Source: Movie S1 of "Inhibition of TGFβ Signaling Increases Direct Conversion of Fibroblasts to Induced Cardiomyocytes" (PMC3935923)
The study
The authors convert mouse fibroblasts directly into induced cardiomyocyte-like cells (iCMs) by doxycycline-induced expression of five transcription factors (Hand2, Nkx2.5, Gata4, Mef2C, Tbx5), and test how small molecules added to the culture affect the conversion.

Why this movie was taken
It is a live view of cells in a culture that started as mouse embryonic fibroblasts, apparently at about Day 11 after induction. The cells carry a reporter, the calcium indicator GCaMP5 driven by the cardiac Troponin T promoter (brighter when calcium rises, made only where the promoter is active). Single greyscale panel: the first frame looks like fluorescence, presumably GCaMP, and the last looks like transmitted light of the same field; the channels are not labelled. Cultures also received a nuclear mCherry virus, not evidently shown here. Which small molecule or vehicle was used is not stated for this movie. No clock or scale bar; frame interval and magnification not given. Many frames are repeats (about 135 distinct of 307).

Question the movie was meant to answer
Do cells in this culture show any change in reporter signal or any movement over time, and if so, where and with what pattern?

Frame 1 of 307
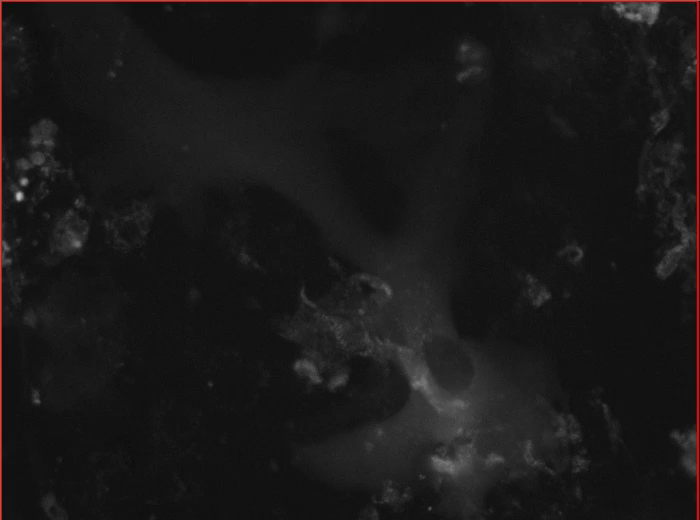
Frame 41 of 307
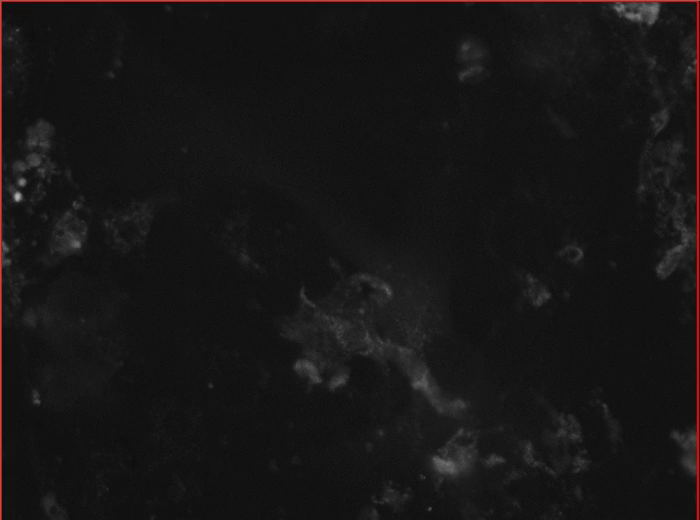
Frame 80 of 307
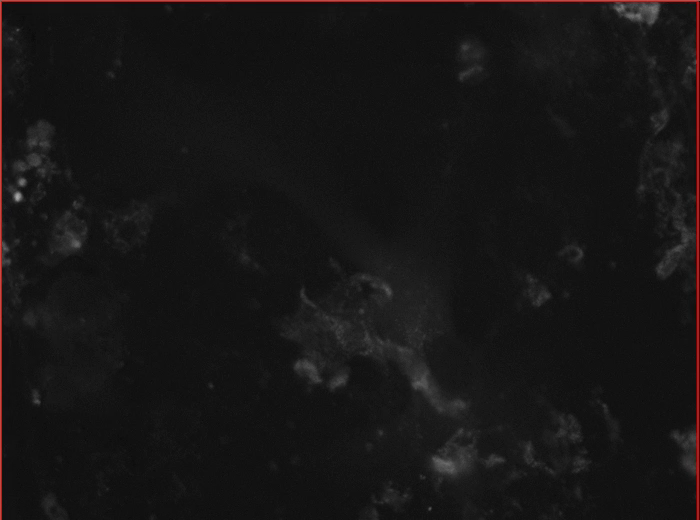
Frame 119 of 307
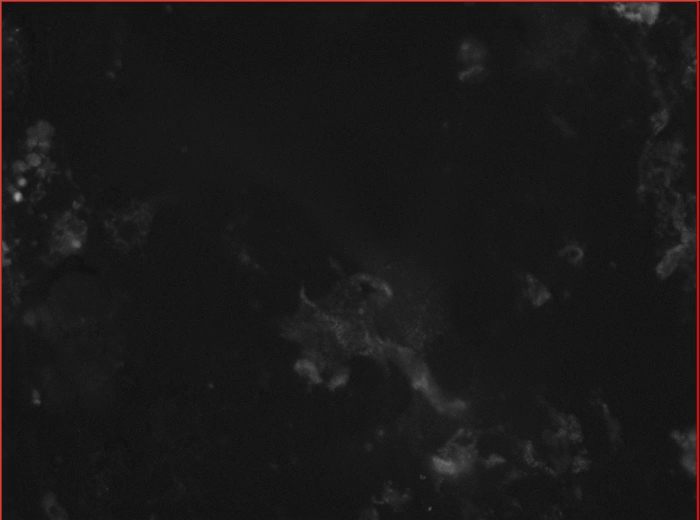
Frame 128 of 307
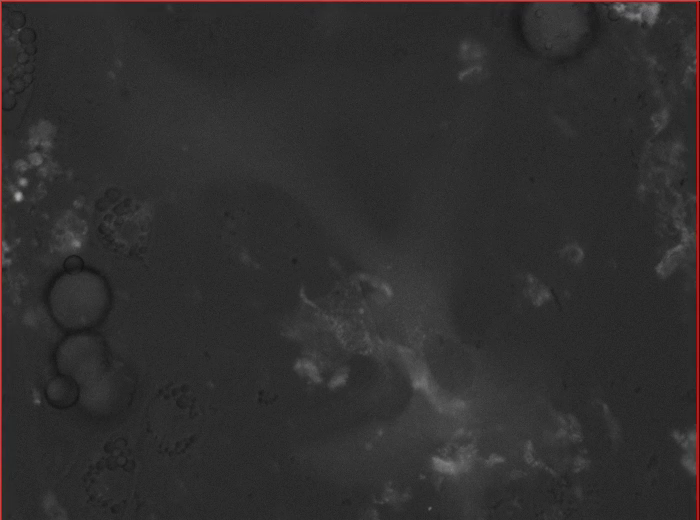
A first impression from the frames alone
The part that clears calcium slowly is also the part that material is pulled toward. Seen: after each transient the perinuclear body dims first. The neck and upper arm stay lit (frames 62, 70, 148, 202) and build up signal across the burst at 45-64. Material on several sides moves toward the upper arm and not toward the nucleus, and lengthwise fibres run through neck and arm. Known: troponin C and other myofilament sites buffer calcium, and a thin process has more membrane per volume, so surface extrusion alone should clear it sooner. Inference: the cell may be divided into a fast-clearing, store-rich perinuclear zone and a contractile arm where filament buffering or scarce SERCA prolongs calcium. Sensor saturation in the arm or an overlapping second cell are alternatives; the beat-to-beat build-up argues against saturation at the first beats.

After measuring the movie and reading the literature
One patch of a beating cell clears calcium slowly
In one reporter-positive territory that is either one heart-like cell or two overlapping ones, a patch of the upper arm held its calcium signal about twice as long as the region around the nucleus after all four measurable bursts, and nearby material was pulled toward it, but the pull relaxed before the patch's calcium did.

First, the limits. This is one territory in one movie. The cause cannot be tested: there is no membrane marker, no stain for calcium pumps, no drug and no second sensor. In Movie S3, the only other movie with usable transients, 0 of 3 cells has a slow patch away from its nucleus.

A heart cell lowers its calcium after each beat. Here a patch of the upper arm does so about half as fast as the region around the nucleus, after 4 of 4 measurable bursts. At frame 71, 14% of the body signal is left and 51% of the patch signal. The body is brighter at rest and at peak yet dimmer during decay, which no display curve can produce. The beats at 93-96 bring the patch to only half its maximum and still decay slowly, so sensor saturation is unlikely.

Two parts of the first reading need narrowing. The slow region is not the whole arm: the web, right branch and far tip clear almost as fast as the body, and the neck is hidden by moving debris. The beat-to-beat build-up is strongest in the patch (1.65 to 2.22-fold in three bursts) but also occurs elsewhere outside the body, up to about twofold in the right branch.

The pull is confirmed in space. Of 57 readings of moving points, 42 aim at the patch and only 8 at the nucleus; the centre estimated from motion alone overlaps the patch. In time the two part. Displacement has mostly relaxed while the patch is still bright, and it hardly grows across a burst while the patch signal nearly doubles. Contraction thus follows the faster signal, although force may saturate. Adult cells with troponin-anchored sensors also show faster, not slower, decay there. Filament buffering is therefore possible but not favoured.

The main choice is between weaker clearance in one part of one cell (about 40%) and a second coupled cell lying over the arm (about 30%). Movie S3 favours the second: decay differs about twofold between cells and little within them. The gradual transition and the absence of a visible border or second nucleus favour the first, but widefield blur could hide both.

The paper uses the movie only to show beating. Uneven calcium handling inside cardiomyocytes is already known in principle. What may be new is its place, in a reprogrammed culture and at the centre of pull. A membrane label and confocal imaging of such a cell would settle the main rival.

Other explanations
(1) A second, electrically coupled reporter cell overlapping the arm, about 30%. For: in S3 large decay differences fall between cells (areas about 4 against 7) and little within; factorisation gives a compact arm patch. Against: no border or second nucleus seen; gradual change where S3 borders are sharp. Widefield blur could hide both. (2) Slow, bound or locally different sensor, about 10%: not excluded. (3) Saturation, about 3%: the beats at 93-96, where the patch reaches only half its maximum, are still slow. (4) Thickening or movement as main cause, about 1-2%: mapped motion 1-4 px, relaxes earlier, while patch signal above background at frame 71 is about threefold rest; it may distort values, and it is worse than it looks if the patch also thickens as material converges. (5) Tearing, compression, display curve, under 1%: web and tip at the same height decay fast, noise refreshes each distinct frame, lag lasts several frames, levels cross. (6) Surface-to-volume difference overlaps with the main reading: thin web fast, arm slow, but the brightest region (body) is fast, so it is not enough alone.

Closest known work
Nearest opened: PMC6107030 (passages). Same: uneven placement of calcium-handling proteins within one cardiomyocyte alters calcium signals. Differs: computer model of adult atrial cells with uneven ryanodine receptors and channels; it names uneven SERCA or exchanger as still to study; no decay map. PMC6485313 (passages): troponin-anchored sensors in adult guinea pig cells decay faster than the free sensor, which weighs against a simple filament-buffering account, though cell and sensor differ. PMC3935923 (source, opened): same reporter, no regional kinetics. Only abstract openings seen: PMC5789715, PMC6373492 (nuclear against cytosolic calcium), PMC4630588 (slow GCaMP kinetics distort signals). Left as new: a slow decay patch away from the nucleus, on which material converges, in one territory of a reprogrammed culture. Eight searches found no such map, but they match titles and abstracts only.

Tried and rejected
Claim of five bursts: cut to four, the last is spoiled by the channel change. Claim that only the patch builds up: withdrawn. My first centre of motion, off the patch: replaced after a direction-aware test. Slow neck: unsafe. Travelling wave at onset: inconclusive, edges are motion-contaminated. Two-component factorisation separates an arm patch but also takes in neck debris and a strip of body. First transmitted-light tracker crashed; block matching shows left droplets still moving after fluorescence is off (SD 1.0 px), but matching while both channels overlap is poor (0.4-0.7). No time constants in seconds: no clock.

